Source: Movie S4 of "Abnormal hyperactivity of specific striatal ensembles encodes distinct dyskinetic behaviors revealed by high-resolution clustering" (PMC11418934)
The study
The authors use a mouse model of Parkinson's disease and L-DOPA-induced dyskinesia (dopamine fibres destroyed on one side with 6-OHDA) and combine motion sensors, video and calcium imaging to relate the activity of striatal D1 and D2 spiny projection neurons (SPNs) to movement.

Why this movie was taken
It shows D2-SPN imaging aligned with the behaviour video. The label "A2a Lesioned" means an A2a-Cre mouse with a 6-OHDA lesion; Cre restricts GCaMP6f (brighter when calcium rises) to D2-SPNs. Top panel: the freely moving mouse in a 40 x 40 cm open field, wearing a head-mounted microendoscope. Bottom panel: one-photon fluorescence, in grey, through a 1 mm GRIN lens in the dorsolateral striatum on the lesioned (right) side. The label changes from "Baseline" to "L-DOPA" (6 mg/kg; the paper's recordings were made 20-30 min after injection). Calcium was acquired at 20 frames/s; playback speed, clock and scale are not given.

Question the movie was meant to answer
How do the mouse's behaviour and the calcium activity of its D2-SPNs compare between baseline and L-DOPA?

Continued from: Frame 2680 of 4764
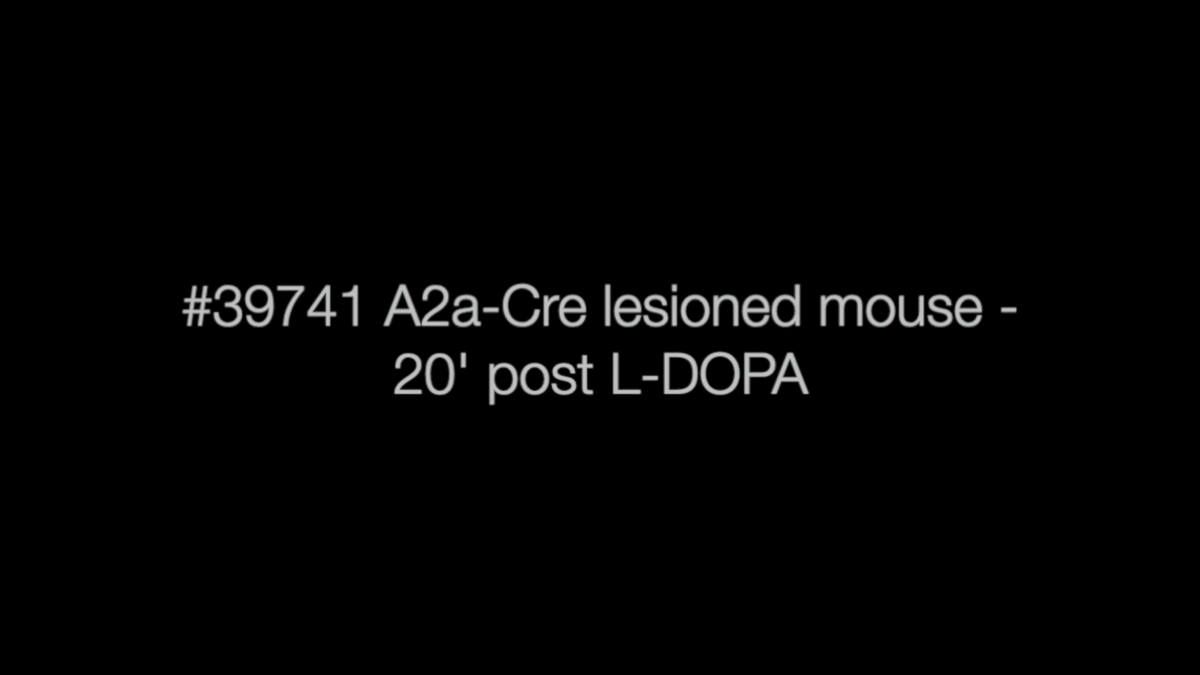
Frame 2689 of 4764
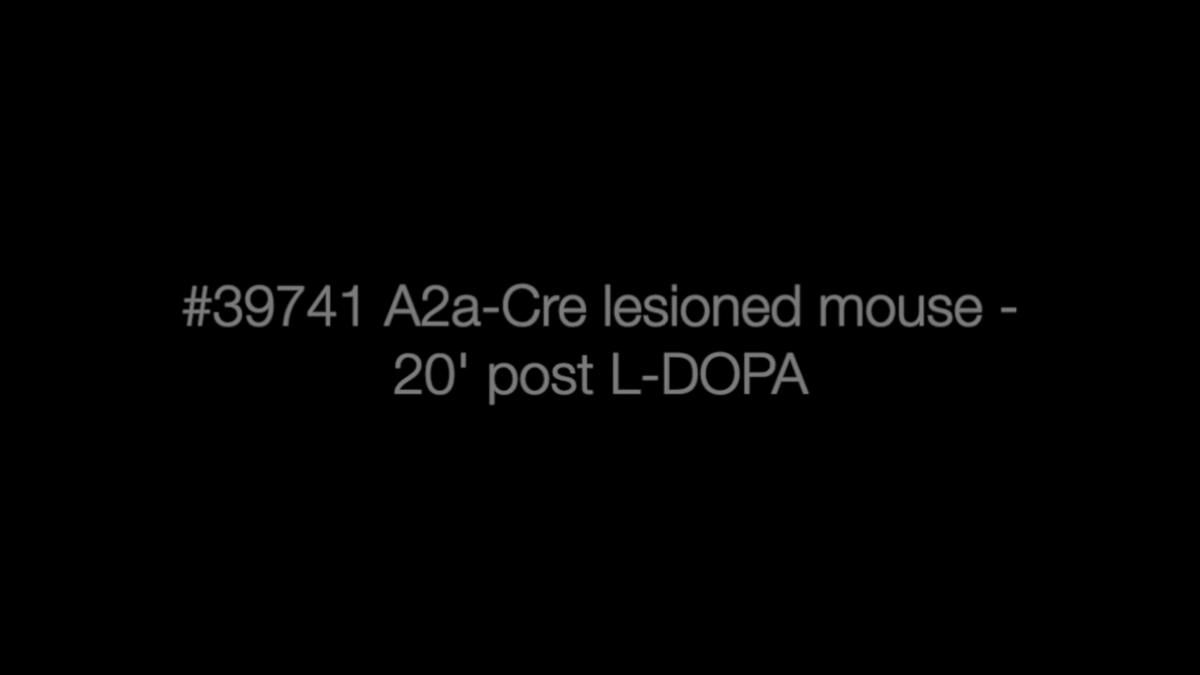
The D2-SPNs and the mouse are still hidden while the title card fades out, so this interval shows no change in firing or behaviour, and the L-DOPA prediction remains untested. The dimming belongs to the card and is not a fall in calcium.

One caution applies to reading the somata when they return. In other work, mainly in brain slices, D2-receptor signalling reduces SPN excitability and also suppresses L-type calcium channels and NMDA-receptor calcium entry. Dimmer or rarer GCaMP6f transients after L-DOPA could therefore reflect fewer spikes, less calcium admitted per burst, or both, and this movie cannot separate them.

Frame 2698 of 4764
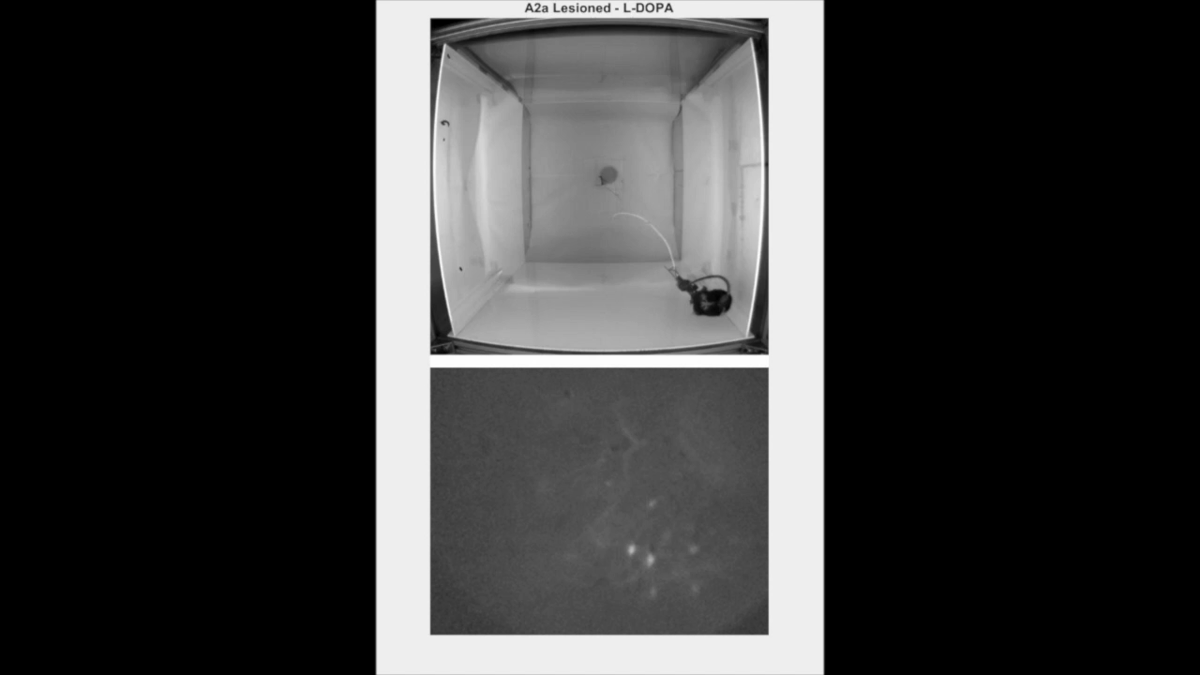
Recording resumes 20 minutes after L-DOPA, but this first image cannot be taken as D2-SPN activity under the drug. It shows two bright neighbouring somata, several fainter ones and the branching streaks, all at the brightness of the baseline record. The bright pair sits where two neurons fired strongly at baseline just after the mouse had turned out of its corner. An image carried over from the baseline calcium recording, or shown at another display setting, is the likeliest explanation. The real L-DOPA state of these cells, and my prediction of fewer transients, are therefore still untested.

The behaviour view has changed to the drugged session, and it is still taken through the floor. The mouse is near a corner with its head pointing away from it, its trunk bent and its tail swept forward beneath the body rather than trailing behind. Such a bent posture could be the start of turning or of axial dyskinesia, but one moment cannot show which way the animal is moving.

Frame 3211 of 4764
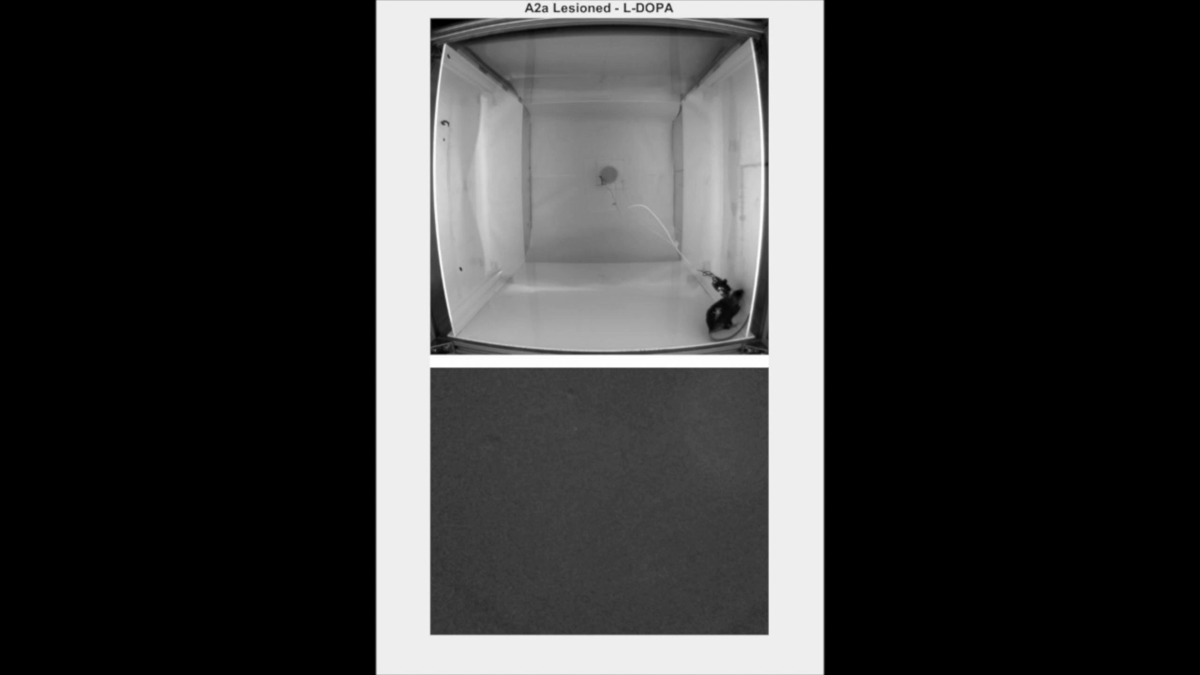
D2-SPNs on the lesioned side are almost silent while the mouse turns steadily to its left, away from the lesion, as the L-DOPA prediction expected. Only a few weak, brief spots appear, and a clear transient is present in about 3% of the sampled frames, against about two thirds at baseline. Probably, dopamine acting through D2 receptors lowers excitability, calcium entry per burst, or both, so excitatory input no longer evokes detectable transients. The background is about 16% dimmer than at baseline and the branching streaks are largely lost, which may partly be a fall in shared neuropil calcium; focus or display could exaggerate the silence, but a change this small in brightness would not by itself hide transients of baseline size.

The mouse pivots in its corner through two full circles and part of a third, one about every 200-230 frames, always in the same direction. Because it is seen from beneath, this rotation is to its left, contralateral to the lesion. The trunk stays bent and the tail sweeps under the body as it goes. This differs from the long baseline pauses and fits L-DOPA-driven turning, probably powered by sensitised D1-SPNs, which are not imaged. Some axial dyskinesia may be part of it, but the view gives no score.

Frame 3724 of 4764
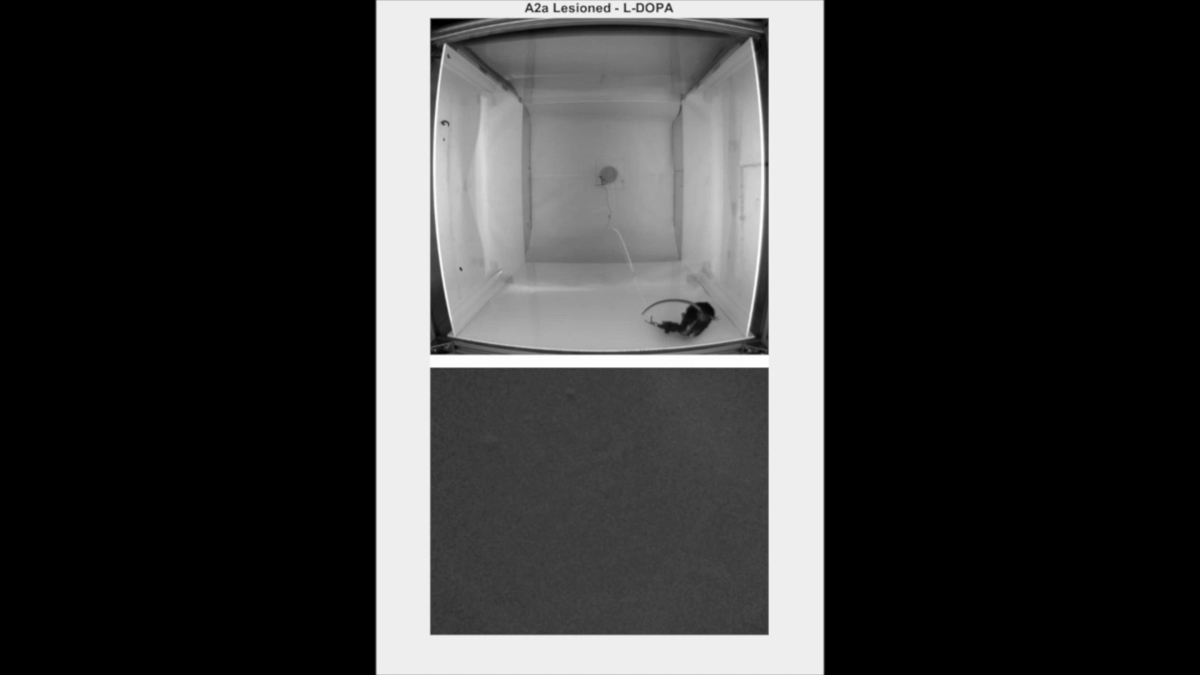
D2-SPNs stay mostly silent while the mouse turns under L-DOPA, but a group breaks through when it pauses. After one cell lights weakly, the mouse holds a fixed posture, and three somata brighten strongly within a short time, their elongated processes visible, with a fourth fainter spot just before. As the pause ends they fade and a further cell, well below the streak region, lights while the next turn begins. Another single soma glows later, and the field is dark again by the end. These cells probably received enough convergent cortical and thalamic input to overcome D2-receptor inhibition briefly. Their visibility shows that the preparation can still report transients, so imaging failure alone is a less likely cause of the silence.

The mouse adds about one and a half more circles, again to its left. In the pause it faces away from the corner with its trunk bent and its tail under the body, then it resumes in the same direction. Activity in the pause and near-silence in the turns suggest that contralateral turning is the state with strongest D2-SPN suppression, although one pause cannot establish this. The repeated bent posture could be dyskinetic and driven by unimaged D1-SPNs.

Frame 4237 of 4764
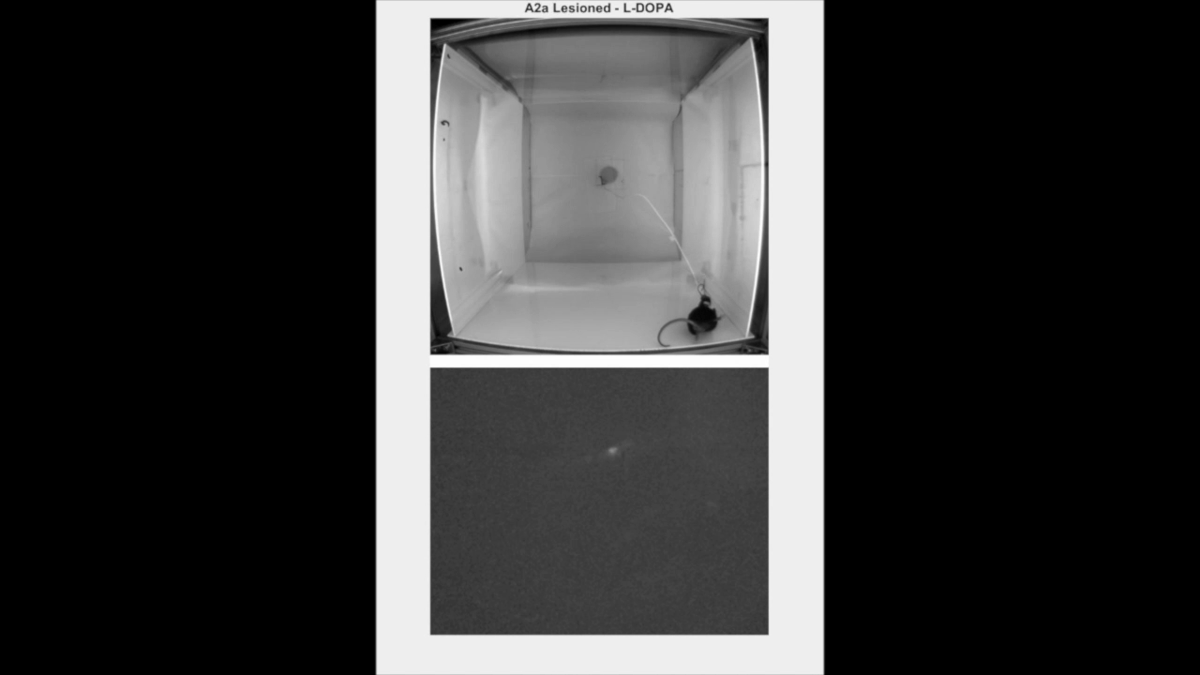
D2-SPNs again stay quiet while the mouse turns and fire mainly when it pauses. No clear transient appears through a full leftward circle, then one soma brightens very strongly, with an elongated halo that is probably its processes, soon after the animal stops with its head away from the corner. It goes dark while the posture is still held, so the pause alone does not sustain firing. As the mouse starts round again several weaker sites light one after another, including a diffuse branched patch toward the field edge, and finally a single soma lights close to the earlier bright one, probably a neighbour because its position differs slightly. Convergent cortical and thalamic input may be overcoming D2-receptor inhibition in a few cells at a time, or dopamine may be lower at some moments or in some places.

The mouse completes nearly two more circles in its corner, all to its left, contralateral to the lesion. The last soma fires during the turn, so suppression while turning is not complete. The consistent direction makes exploration a poor explanation for the recurring postures; turning with possible axial dyskinesia fits better.

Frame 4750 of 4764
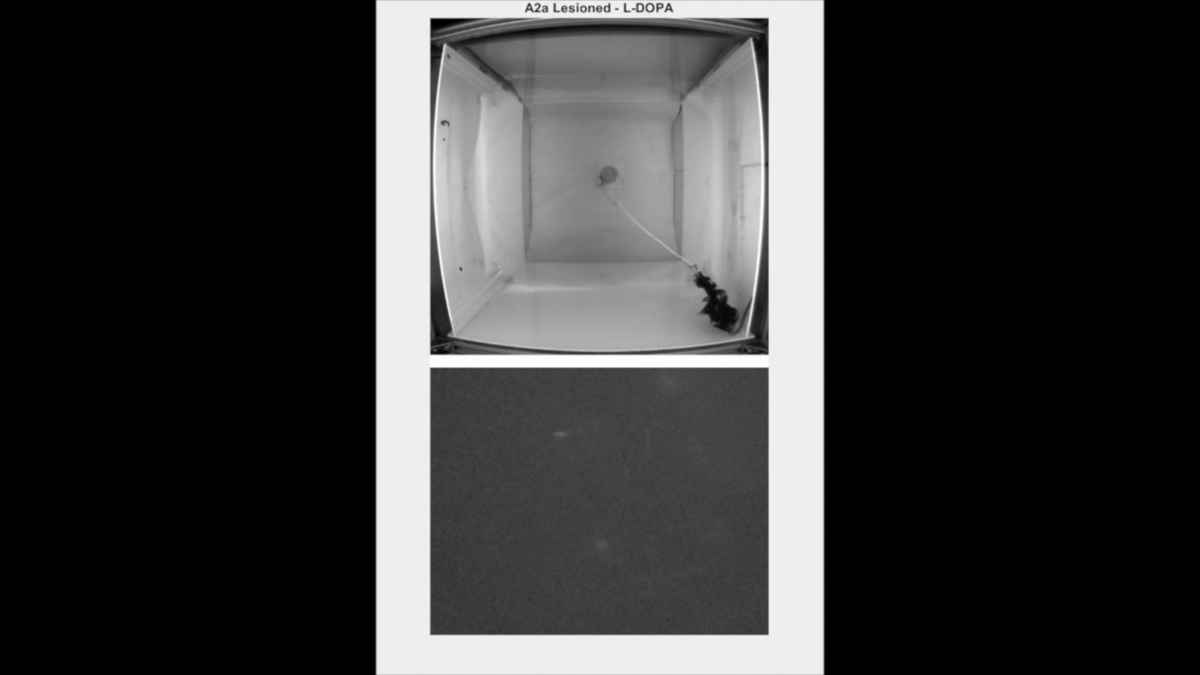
Small groups of D2-SPNs keep firing under L-DOPA, mostly while the mouse pauses between leftward turns. The bright soma goes dark as the turn finishes. At the end of the next pause about five cells light together, and the field is nearly silent through the following circle. In a second, longer pause a few weak cells fire, then one at the field edge stays bright for much of the time, and it is fading as two others light up when the mouse begins to move.

Those last two somata sit where two of the earlier group did, and both times they fire as the pause ends and the next turn begins. The same two sites also lit in that order at the end of the first L-DOPA pause. Cortical and thalamic input tied to starting a turn probably re-recruits the same cells despite D2-receptor inhibition. Three matches could still be chance, one pause passed without the second cell, and the first cell has also fired alone.

The mouse makes about one and a third more circles to its left, away from the lesion, without travelling. Clear transients are now present in about 39% of sampled frames, the most since the drug but fewer than in any baseline stretch, so D2-receptor inhibition is partial.

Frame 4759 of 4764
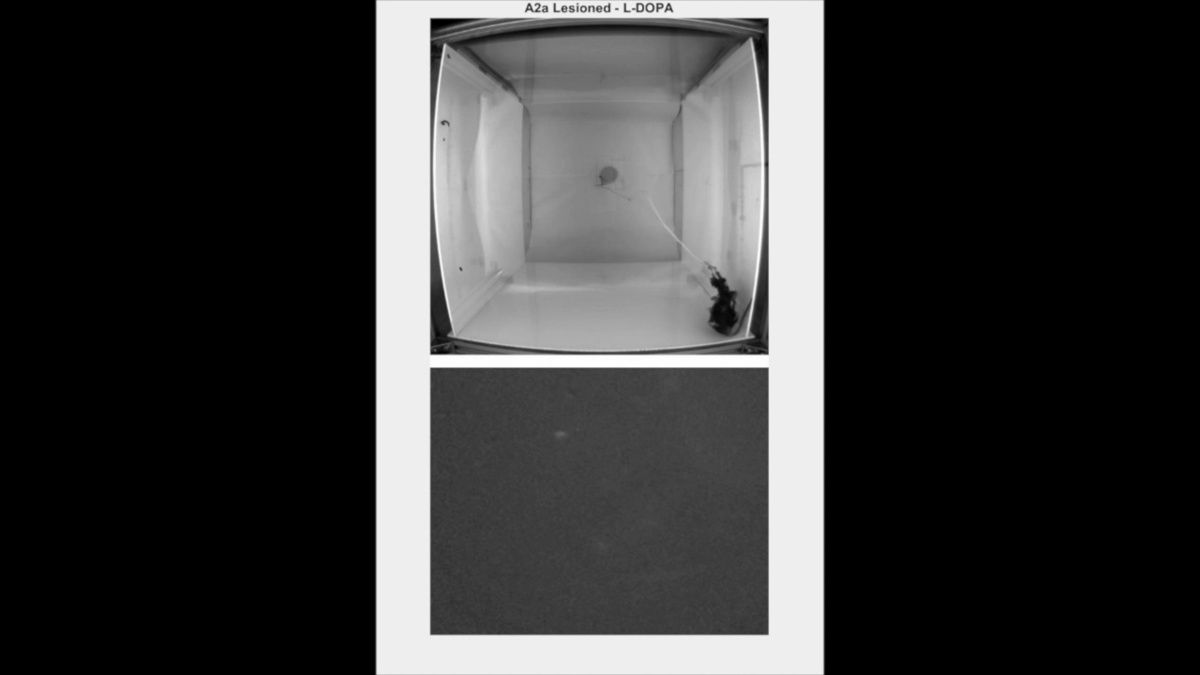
The D2-SPNs that were active together are now separating: one soma, past its peak, holds nearly the same brightness, while the second fades almost to background and the diffuse patch at the field edge all but disappears. A whole-field focus or brightness change should have dimmed all three, so the fading cells have probably stopped spiking and are clearing calcium while the persistent one still receives enough excitation to keep firing. Slower calcium clearance in that cell is also possible.

Over the same frames the mouse swings its head and forebody further round, with its rump and tail staying in the corner. Seen from beneath, the swing is to its left, away from the lesion, and continues the direction of the earlier circles, so it is probably the start of another L-DOPA-driven turn. The fading cells therefore fall silent as turning resumes, as in earlier cycles, although one cell remains active. Near the movie's end, D2-receptor inhibition remains incomplete and differs between cells or moments.

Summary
D2-SPNs integrate cortical and thalamic excitation and inhibit the external globus pallidus, restraining movement in the classical model. The 6-OHDA lesion removes most of the dopamine acting on their inhibitory D2 receptors; L-DOPA should restore that inhibition.

At baseline (691-2457), D2-SPNs fired one or a few at a time, with a clear transient in about two thirds of the sampled frames. Activity was similar in walking and near-stillness and rose to about three sites at once around one large rightward turn, toward the lesion, and the stillness after it (2057-2297).

A title card (2464-2689) hid the drug's onset. The first image afterwards (2698) still shows baseline-level brightness and a baseline pair of cells, so it probably does not report L-DOPA. From then on the mouse circled in a corner, about seven times, always to its left, away from the lesion. D2-SPNs were almost silent to 3211, then broke through in small groups, mostly during pauses between turns. D2-receptor inhibition probably made firing less likely without abolishing it.

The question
The movie answers much of it for one mouse. At baseline the mouse walked, then paused for long periods, with D2-SPN transients largely independent of how much it moved. Under L-DOPA it pivoted almost continuously leftward, contralateral to the lesion (the camera views from below, so directions are mirrored), with a bent trunk. Clear transients fell from about 41 to 15 per 1000 frames. They were present in about 46% of frames in the four long pauses but 14% of the rest. This agrees with other work in which L-DOPA lowers D2-SPN activity (PMC12139814) and reverses lesioned mice's turning bias (PMC8163504). In the companion D1-SPN movie, active sites counted the same way rose about threefold under L-DOPA. Dyskinesia itself cannot be scored here. One mouse, short excerpts and a dimmer L-DOPA image limit the comparison, although the dimming is too small to explain the fall alone.

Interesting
First, D2-SPNs under L-DOPA fired mainly when turning stopped (3345-3481, 3945-4089, 4313-4393, 4545-4721). Suppression may be deepest during contralateral turning, or D2-SPN firing may help to interrupt it. I am fairly sure of the association, but unsure of its direction. Track heading, align transients to turn stops and starts, and briefly excite or inhibit D2-SPNs during turning.

Second, the same two sites fired in the same order as three pauses gave way to a new turn (3457-3513, 4385-4417, 4737-4745). This could be a small ensemble linked to starting a turn that survives dopamine inhibition. Confidence is low to moderate, since one pause lacked the second cell and the first once fired alone. Follow more cycles and compare with time-shifted data.

Third, the branching streaks, clear through baseline, were largely lost under L-DOPA, when their contrast was about a third lower. They flashed with activity at baseline and single cells lit similar elongated processes, so they may be calcium-dependent neuropil signal that L-DOPA reduced. Focus or display could also explain it, so confidence is low. Use a calcium-insensitive fluorophore in the same cells.

